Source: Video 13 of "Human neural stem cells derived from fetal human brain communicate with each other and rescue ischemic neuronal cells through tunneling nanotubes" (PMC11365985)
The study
The authors culture non-immortalized human neural stem cells (hNSCs) from fetal brain, alone or with neuron-like differentiated SH-SY5Y cells, and ask how the cells communicate and whether hNSCs affect SH-SY5Y cells after oxygen-glucose deprivation (OGD, 0.2% O2 without glucose or serum for 24 h, then reoxygenation).

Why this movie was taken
It belongs to the live imaging of direct-contact co-cultures of healthy hNSCs with OGD-treated SH-SY5Y (text cites Videos 11–13). The caption gives only the number. Single panel: grey is apparently phase contrast; red is probably MitoTracker, a membrane-potential-dependent mitochondrial dye loaded into the hNSCs beforehand. The paper says the SH-SY5Y carried the green membrane dye DiO, but no green is evident in the two frames seen, so which cell is which is unsure. Printed clock 00:00 to 10:50, read as min:s, about 5 s per frame. No scale bar seen.

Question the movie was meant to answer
How does the labelled mitochondrial signal behave over time, within cells and in any thin processes between them?

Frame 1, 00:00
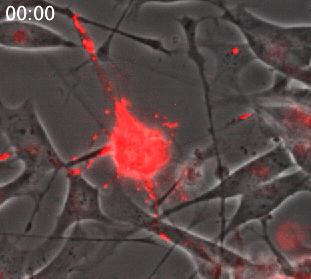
The culture pairs human neural stem cells with neuron-like SH-SY5Y cells injured by oxygen-glucose deprivation, which starves the respiratory chain and glycolysis together; reoxygenation then typically adds oxidative damage. In healthy cells, kinesin and dynein carry mitochondria along microtubules to places that need ATP or calcium buffering. In other cultures, mitochondria pass along tunnelling nanotubes, thin actin-based bridges, even between SH-SY5Y cells (PMC6341166). The movie can test whether labelled organelles travel along processes and cross into neighbours.

At the start, one cell holds most of the label. Its soma is so densely filled that single mitochondria cannot be resolved, and if the dye is MitoTracker, they were polarized when they took it up. The cell is already connected: labelled clusters string out along a long process, and shorter extensions reach neighbouring cells on two other sides. This beaded spacing suits mitochondria distributed along a neurite-like process, though one frame cannot show whether they move.

A companion recording of this field shows DiO in the surrounding cells, so they are probably SH-SY5Y. The loaded cell's processes lack DiO, as expected of an hNSC, but a compact part of its soma carries it, perhaps as membrane taken up from neighbours, so its identity is likely rather than certain. The neighbours' faint, diffuse central signal is strongest where DiO is strongest and is probably spectral overlap. Their few bright spots are not; they could be earlier transfer, or dye alone, which can pass between touching cells without mitochondria (PMC10917768).

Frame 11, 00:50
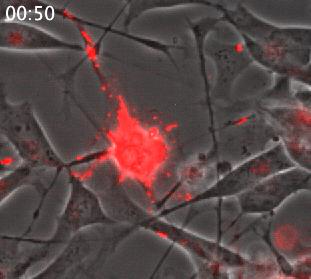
The cells are remodelling their contacts while the labelled organelles keep shifting within them. A thin unlabelled process beside the cells below retracts by more than a soma length, and other neighbours reshape their tips and edges. That much cytoskeletal work fits minutes better than seconds, so the clock I read as min:s is probably hours:minutes, about 5 min per frame.

The loaded cell keeps its connections. In the long process, the clusters rearrange and beads reappear near the soma, with no consistent direction, as expected from intermittent, bidirectional motor transport. Toward the left-hand neighbour, label forms a nearly continuous strand, then gathers near the contact. This places probable mitochondria at the boundary, but does not show them crossing. A ring-like structure emerges at the soma edge, possibly a vacuole or small bleb.

In a neighbour, a bright punctum moves to the cell margin and partly returns. Its origin remains unknown.

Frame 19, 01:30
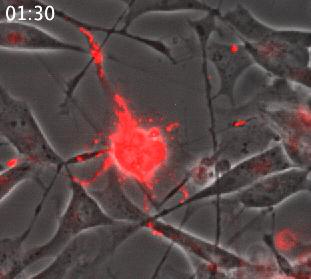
The loaded cell is redistributing organelles among its contacts, with movement in different directions at once. Below the soma, beads extend down a short process until label reaches the neighbour's process. By 01:30 a bright spot sits at that junction, almost joined to a cluster already present over the neighbour's DiO-positive process. This is the best candidate for a crossing so far, but the spot could equally be part of that cluster sliding back toward the contact, or label in overlapping processes.

In the long process, the farthest label disappears late in the interval and the remaining clusters lie closer to the soma, consistent with dynein-driven return, although bending of the process could contribute. Toward the left-hand neighbour, the broad patch of label draws out into a thin strand that persists, suggesting a stable, occupied extension. The dark process above it carries DiO in the companion recording, so it belongs to the left-hand neighbour and reaches the loaded soma. A second bead keeps its place there, first on the process's edge and by 01:30 over it, probably paused or docked; overlap cannot be told from entry.

Nearby, a process without mitochondrial label thickens and spreads at its tip, so exploratory, probably actin-driven outgrowth continues alongside transport.

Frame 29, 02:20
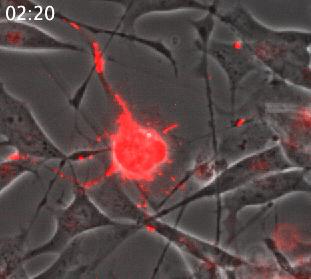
The loaded cell is extending its labelled organelles to more distant contacts while drawing them back from a nearer one. In the long process, the outermost label separates and moves outward to where another cell's process crosses, and from 01:55 it persists there as a distinct cluster while the rest condenses behind it. The inward return I described was therefore temporary. Whether the cluster has entered the crossing process, which is DiO-positive, or lies over it is unclear.

Beyond the tip of the lower-left strand, puncta appear and by 02:20 form a broken trail toward a brighter spot in the far-left neighbour. If these are mitochondria, they may be spreading through a continuous bridge, but the neighbour's own label could contribute.

Below the soma, the junction spot is no longer separate at 01:35, yet the neighbour's cluster gains no lasting label, which argues against a completed delivery. Beads still reach the junction at 01:45 and then withdraw, leaving a gap, while the cluster stays near the contact. That contact looks like repeated visiting, with no crossing shown. Left of the soma, beads collect over the neighbour's dark swelling from 02:00. The bead beside the soma stretches into a short rod, perhaps along a fine protrusion.

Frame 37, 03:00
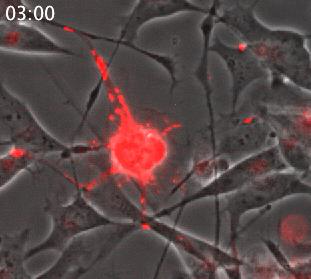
The loaded cell is resupplying contacts it had partly emptied, and one organelle I called docked turns out to be mobile. Over the neighbour's dark process left of the soma, that bead stretches toward the soma and has mostly left the swelling by 02:55, so it was paused at most, and label lying over a DiO-positive process has come back.

Below the soma, beads refill the gap, touch the neighbour's cluster at 02:30 and form a nearly continuous strand by 02:45, then a thinner chain that still reaches the junction. The cluster stays beside it without a lasting gain in label, so repeated visits are supported but entry is not. In the long process, label briefly bridges toward the outer cluster at 02:40, then breaks. That cluster ends up aligned with the crossing process, which fits entry or simple overlap.

The far-left trail thins as the neighbour's spot becomes compact and brighter, compatible with arrival or with local clustering. Nearby, one process without mitochondrial label narrows from a broad tip into a spindle with a thin leading filament. Another, below the left-hand contact, withdraws from 02:30 and balls up at the contact by 03:00, probably by contraction after losing adhesion.

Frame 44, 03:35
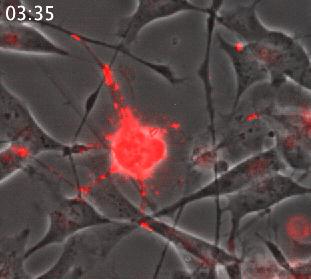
The loaded cell is pulling its main process back while keeping its distant contact. The dense cluster shifts toward the soma, mostly by 03:10, and side beads at the process base are drawn in or lost. The stretch beyond it thins to a straight strand. The outermost cluster also moves somaward but stays at the crossing process, which shifts slightly with it. That suggests an adherent contact under tension, and means some apparent organelle movement is movement of the process itself. It does not show entry.

Below the soma, the bead chain thins, while the neighbour's cluster elongates along the neighbour's own axis, so it probably lies inside that cell; its source remains unknown. Left of the soma, beads re-enter the swelling, supporting shuttling. The far-left trail reappears at 03:30, arguing against simple depletion by one-way delivery.

The rod beside the soma becomes an isolated spot, probably still in a fine protrusion. Between 03:10 and 03:20 a rounded neighbour withdraws a thin unlabelled process.

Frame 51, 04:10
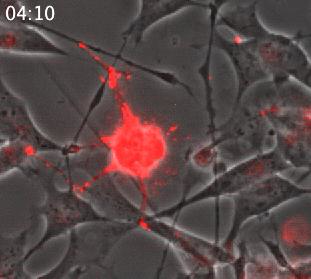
The loaded cell is maintaining a long route to the far-left neighbour. From 03:45, beads line up from its lower-left contact to that neighbour's bright spot, merge into a streak near the spot by 04:05, then thin again. The spot also shifts toward the trail, the opposite of simple one-way delivery. It may be a terminal cluster in the loaded cell's own extension, so its place inside the neighbour is less certain than I implied.

In the long process, label refills the straight strand by 04:10. The outer cluster and the crossing process shift somaward together, strengthening the case for an adherent contact under tension. The crossing process nevertheless advances its tip, probably by growth-cone-like protrusion, and two side puncta flank the dense cluster at the end.

Below the soma, label thins into a fine strand while the neighbour's cluster is compact at 04:00; by 04:10 the cluster lengthens toward the junction where the strand ends, so contact is renewed without a resolved crossing. The ring at the soma edge disappears by 04:05, so it was transient, fitting a vacuole or bleb.

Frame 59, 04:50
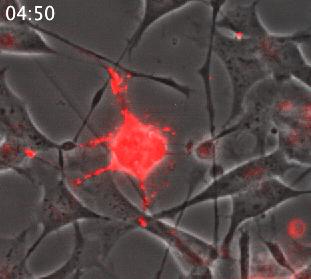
The loaded cell is withdrawing its most distant label while sending organelles into two shorter contacts. In the long process, the outermost cluster slides somaward from 04:15, stretches by 04:35 and joins the dense cluster by 04:50, yet the crossing process stays in place. The cluster therefore probably remained in the loaded cell's own tip, and my earlier suggestion of entry into the crossing process, or firm anchoring there, now looks weak. Tip retraction and dynein-driven return could both contribute.

Left of the soma, beads advance outward from 04:35 in the loaded cell's extension, while the neighbour's DiO-positive swelling at its end, still labelled at 04:35, is empty by 04:50. Label over that swelling therefore comes and goes rather than accumulating, as expected of visits to a contact. The lower-left label spreads from a terminal clump into a row of beads. The far-left trail fades by 04:45 but its spot remains, so that spot does not depend on continuous visible supply. Below the soma, beads again reach toward the junction, but a gap still separates them from the neighbour's cluster.

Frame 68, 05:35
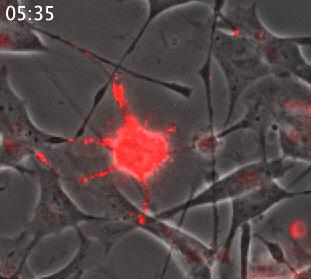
The loaded cell is sending a few organelles past the end of its main process while the dense cluster there draws somaward. Label bends from the tip onto the DiO-positive crossing process by 05:05, and separate small puncta lie along that process by 05:35. This reopens the entry I had called weak, although a fine branch of the loaded cell growing along the process would look the same, and faint label was already there at 04:50.

Left of the soma, a bead lies over the neighbour's swelling at 05:05. The swelling then slides back toward its own cell and lengthens, while the bead shifts to its soma-facing end and by 05:30 lies at or just beyond it. It was therefore probably at the contact, not firmly inside. The strand behind it nearly empties by 05:20 and refills with beads by 05:35, so supply comes in pulses.

The far-left spot elongates and moves off that neighbour's margin toward the loaded cell, which favours inward transport along an extension over stable delivery. Below the soma, beads reach the junction beside the neighbour's cluster, but no crossing is resolved. A first bead appears in the gap toward the rounded neighbour at 05:25.

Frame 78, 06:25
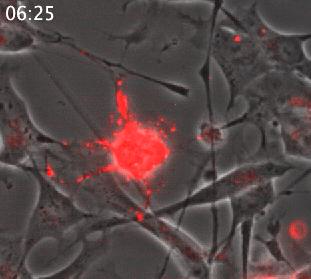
The loaded cell now gives the best candidate so far for a crossing, toward the rounded, DiO-positive neighbour on the side away from the left-hand contacts. A thin, faintly labelled strand links them at 05:35. Beads keep appearing along this gap, one lies part-way at 06:10, and from 06:15 a spot sits just within the neighbour's edge, drifting onto its outer margin by 06:25 as the strand fades from view. Motor transport through a fine bridge would explain the arrival, but the spot could be on the neighbour's surface, a captured vesicle or its own label.

A process without mitochondrial label withdraws past the loaded cell's main tip, its swelling rounding up by 06:00 and spreading again beyond by 06:15. It takes no visible label with it. Puncta remain along the other crossing process even as a gap opens behind them, keeping entry there possible, though a fine branch still fits.

Left of the soma, the neighbour's tip has slid clear, leaving the bead stranded in the gap at 05:50 before the chain breaks up; that bead did not go with it. The far-left spot leaves the body of its first neighbour and moves along a lower edge. Beside the soma, a ring-shaped labelled structure gives way to scattered puncta, perhaps blebbing or vesicle release.

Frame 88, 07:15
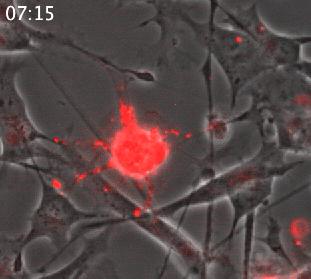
The loaded cell is probing the rounded neighbour repeatedly, with no lasting delivery to it. The spot at that neighbour's margin lies outside it by 06:30-06:35 and has nearly gone by 06:40, so it was not a completed crossing. A bead extends about two-thirds of the way to the neighbour by 06:55, pulls back by 07:05, then beads line up part-way again at 07:15. This suggests bidirectional transport in a thin protrusion that may itself extend and retract.

The main process shortens, leaving faint forked strands to the crossing process. Between 07:05 and 07:15 that process's tip rounds up and withdraws quickly, probably by contraction after adhesion loss, and the puncta along it have faded, weakening entry there.

Left of the soma, a bead reaches the left-hand neighbour's process by 07:05 and stays. The spot that began at the far-left neighbour rounds up and slides along the edge of the triangular cell below, so it is moving from one neighbour's territory to another's. Below the soma, beads still reach the junction, and a separate spot persists over the underlying cell from 06:50, its source unknown.

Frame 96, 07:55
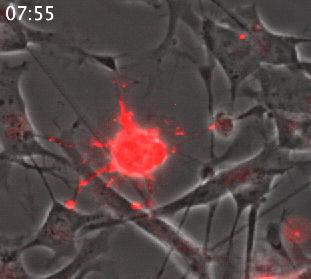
The loaded cell has built its most convincing continuous connection, to the triangular, DiO-positive cell at its lower left. The bright spot there is the one that began at the far-left neighbour: it has slid about one soma width down to this second cell's tip. Beads lengthen the lower-left strand, and by 07:50-07:55 a curved, faintly labelled strand reaches the spot. Spot and strand approach each other, so the spot's arrival from the loaded cell is not shown, and membrane continuity cannot be judged. A spot that changes neighbours is more likely held in an extension or on a surface than inside one recipient.

At the rounded neighbour, a compact spot appears well within the cell's outline from 07:30 to 07:50, about twice as bright as its diffuse signal. At 07:55 it moves out to the near margin, on a faint line to the loaded cell. No bead is seen travelling in beforehand, so the only direction shown is outward; it could lie inside the cell or above it.

The main process tapers while small puncta reappear beyond it. The crossing process withdraws further, its tip turning from round to triangular, perhaps by renewed adhesion. Below the soma, the neighbour's cluster flattens along that cell as the supplying beads thin, so it does not depend on their visible supply.

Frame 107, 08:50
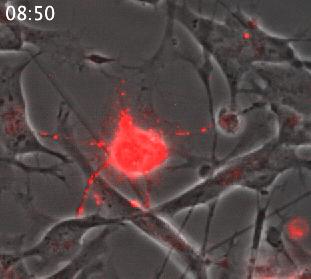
The loaded cell is holding its connection to the lower-left neighbour under what looks like tension. The curved strand straightens, mainly by 08:20, and fills with beads that end in the bright spot. Meanwhile the neighbour loses the thin process above its margin, and its edge drops back and smooths. By 08:50 the spot sits at the strand's tip, just outside that edge, so it now looks most like a terminal cluster in the loaded cell's own adherent extension, possibly at a bridge, with no entry shown.

Toward the rounded neighbour, the spot that left its outline backs away to about one cell radius beyond the margin while beads stay aligned behind it. The neighbour also draws away, so part of the gap is its own movement. This is either a visiting organelle going home or the neighbour's label being drawn toward the loaded cell. Toward the left-hand neighbour, label withdraws by 08:15, then advances to its margin by 08:50, again fitting bidirectional transport. The main process shortens, leaving sparse puncta beyond, and the crossing process ahead of it narrows into a spindle. The separate spot over the underlying cell moves away from the soma and elongates; its host remains unclear.

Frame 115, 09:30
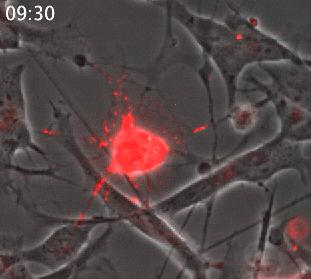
The loaded cell is losing visible continuity with its contacts while reaching farther from its main process. The strand to the lower-left neighbour thickens near the soma by 09:15, then breaks into a proximal cluster and a dimmer terminal spot. That neighbour's body draws away, yet the spot stays over its thin process, so attachment there is likely, but label does not visibly advance into the body. Inward transport with thinning of the strand would explain this; dimming could also be loss of focus.

Toward the rounded neighbour, beads gather into a rod by 09:10, aligned with a fine process from that cell at 09:30, while the cell itself keeps moving away. The gap back to the soma is nearly empty, so either cell's process could hold the rod.

From 09:05, faint puncta stretch from the main process toward the withdrawing swelling, which rounds up by 09:30. That swelling carries DiO in the companion recording and the loaded cell's processes do not, so it is the neighbour's process and could be touched or reached by these organelles, but is probably not the loaded cell's own distal end. Below the soma, the neighbour's cluster persists despite scant supply.

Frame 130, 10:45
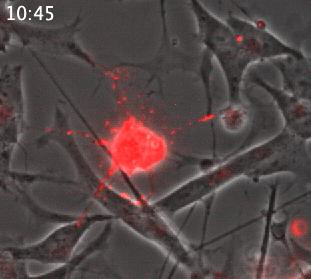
The loaded cell is now holding organelles within a short gap of the rounded neighbour. The rod shows as two beads from 09:35 to about 10:00 and rejoins by 10:10, then advances as a faint bead trail reappears behind it. This favours the rod lying in the loaded cell's own process. The neighbour, farthest away near 09:40, moves back toward it by 09:50, so the approach is partly mutual. At 10:45 the rod still stops outside the neighbour's margin, with no entry shown.

In the main process, the labelled base collapses into a broad edge with short spikes by 10:10, while puncta gather farther out. The withdrawing DiO-positive swelling spreads into a spindle whose thin tip points at those puncta, so the two cells' processes probably touch there; no label moves up into the spindle.

The lower-left strand refills by 10:20, then thins, as the lower-left neighbour's body spreads back to the terminal spot. Toward the left-hand neighbour, label mostly retreats somaward as that cell also withdraws. Below the soma, the neighbour's cluster lengthens along its edge. Over this interval the movie supports two-way traffic and repeated contact, while transfer remains unproven.

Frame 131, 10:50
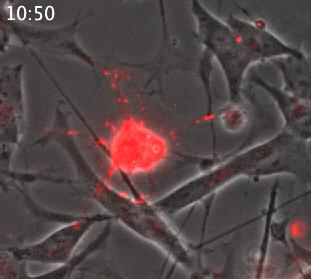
The loaded cell ends the movie still shuttling organelles, with little net change in this single step. Toward the rounded neighbour, the rod keeps its place just outside the margin with a bead behind it, while the faint trail back to the soma nearly disappears. The rod therefore does not need a continuous visible supply, but it has not entered. In the lower-left neighbour, the terminal spot compacts and shifts slightly onto the edge of the cell body as the label behind it fades. This fits short-range movement toward that cell, though one step cannot separate entry from overlap or movement of the contact.

Below the soma, the neighbour's cluster holds at the contact, and puncta remain dispersed in the main process.

Overall, the movie supports bidirectional, probably motor-driven traffic in processes that themselves extend and retract. The companion recording's DiO makes the neighbours probable SH-SY5Y, so label did lie over likely recipients at several contacts, but it came and went, and membrane continuity is unresolved. Transfer remains possible but unproven, and recovery of the injured cells is not measured here.

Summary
The loaded cell, probably an hNSC, keeps most of its labelled organelles in the soma and sends a minority along several processes, probably by kinesin and dynein on microtubules. At 00:00 beads already fill a long process and shorter contacts. By 03:00 an outer cluster lies beside a crossing process, but by 04:50 it has slid back into the main cluster. Other contacts fill and empty repeatedly: below the soma from 01:30, over a left-hand neighbour's process from 01:30, and toward a rounded neighbour from 05:25. One bright spot starts at the far-left neighbour and slides about a soma width to a different, lower-left cell, where a curved strand meets it by 07:55; the strand straightens by 08:50 and breaks up by 09:30. At 10:50 a rod lies just outside the rounded neighbour, and the main process has shrunk to scattered puncta. Visible label falls by about a third over the movie, from bleaching, dye loss or movement out of focus. The processes extend and retract too, so some organelle movement is movement of the process itself. If the clock is really hours:minutes, as the remodelling suggests, this spans nearly 11 hours.

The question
The movie answers this partly. Label moves both ways, as beads, rods and short-lived continuous strands, pausing and reversing at contacts; 01:30–02:20, 03:00–04:50 and 05:35–07:15 show this best. A companion recording of the same field shows DiO in the neighbours, so they are probably SH-SY5Y, and label does lie over their outlines: over the left-hand neighbour's swelling (02:00–05:20), at the rounded neighbour's edge (06:15) and well within its outline (07:30–07:50), and on the lower-left cell's edge (10:50). At the first two sites it left again: the swelling withdrew without its bead, and the rounded neighbour's spots moved out. At 10:50 overlap is not proof of entry. Behaviour inside the soma is unresolved because label is too dense. Transfer is neither shown nor excluded: membrane continuity cannot be seen, the dye's identity is only probable, and such dyes can pass between touching cells without mitochondria (PMC10917768).

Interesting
The rounded neighbour moves away from the loaded cell, with their centres separating from about 1.2 to 1.6 soma widths between 03:00 and 08:00, and a faint strand links them at 05:35. Separating cells can draw out nanotubes (cell dislodgement, PMC13237313), so this may be a tether; a new outgrowth would look similar. The spot seen over this cell at 07:30–07:50 was only seen leaving it, so traffic toward the loaded cell is also possible. Confidence is low to moderate. Membrane and actin labels at higher frame rate, in three dimensions, with actin inhibition, would test it.

The loaded cell's soma holds a compact DiO-positive patch, nearly constant in area from 00:00 to 10:50, while its processes lack DiO. It could be membrane taken up from SH-SY5Y before imaging, an overlying or engulfed DiO-labelled cell, or a sign that this cell is itself an SH-SY5Y that received much label. The patch is clear, its meaning uncertain. An hNSC-specific marker would decide.

A compact spot persists at the upper-right cell from 00:00 to 10:50 without visible connection to the loaded cell, first over a thin, faintly DiO-positive sheet and later over that cell's body. Earlier uptake, its own loading or leaked dye could explain it, so spots alone are weak evidence of transfer. The persistence is fairly certain. Unlabelled controls and donor-specific, genetically encoded mitochondrial tags would test its origin.

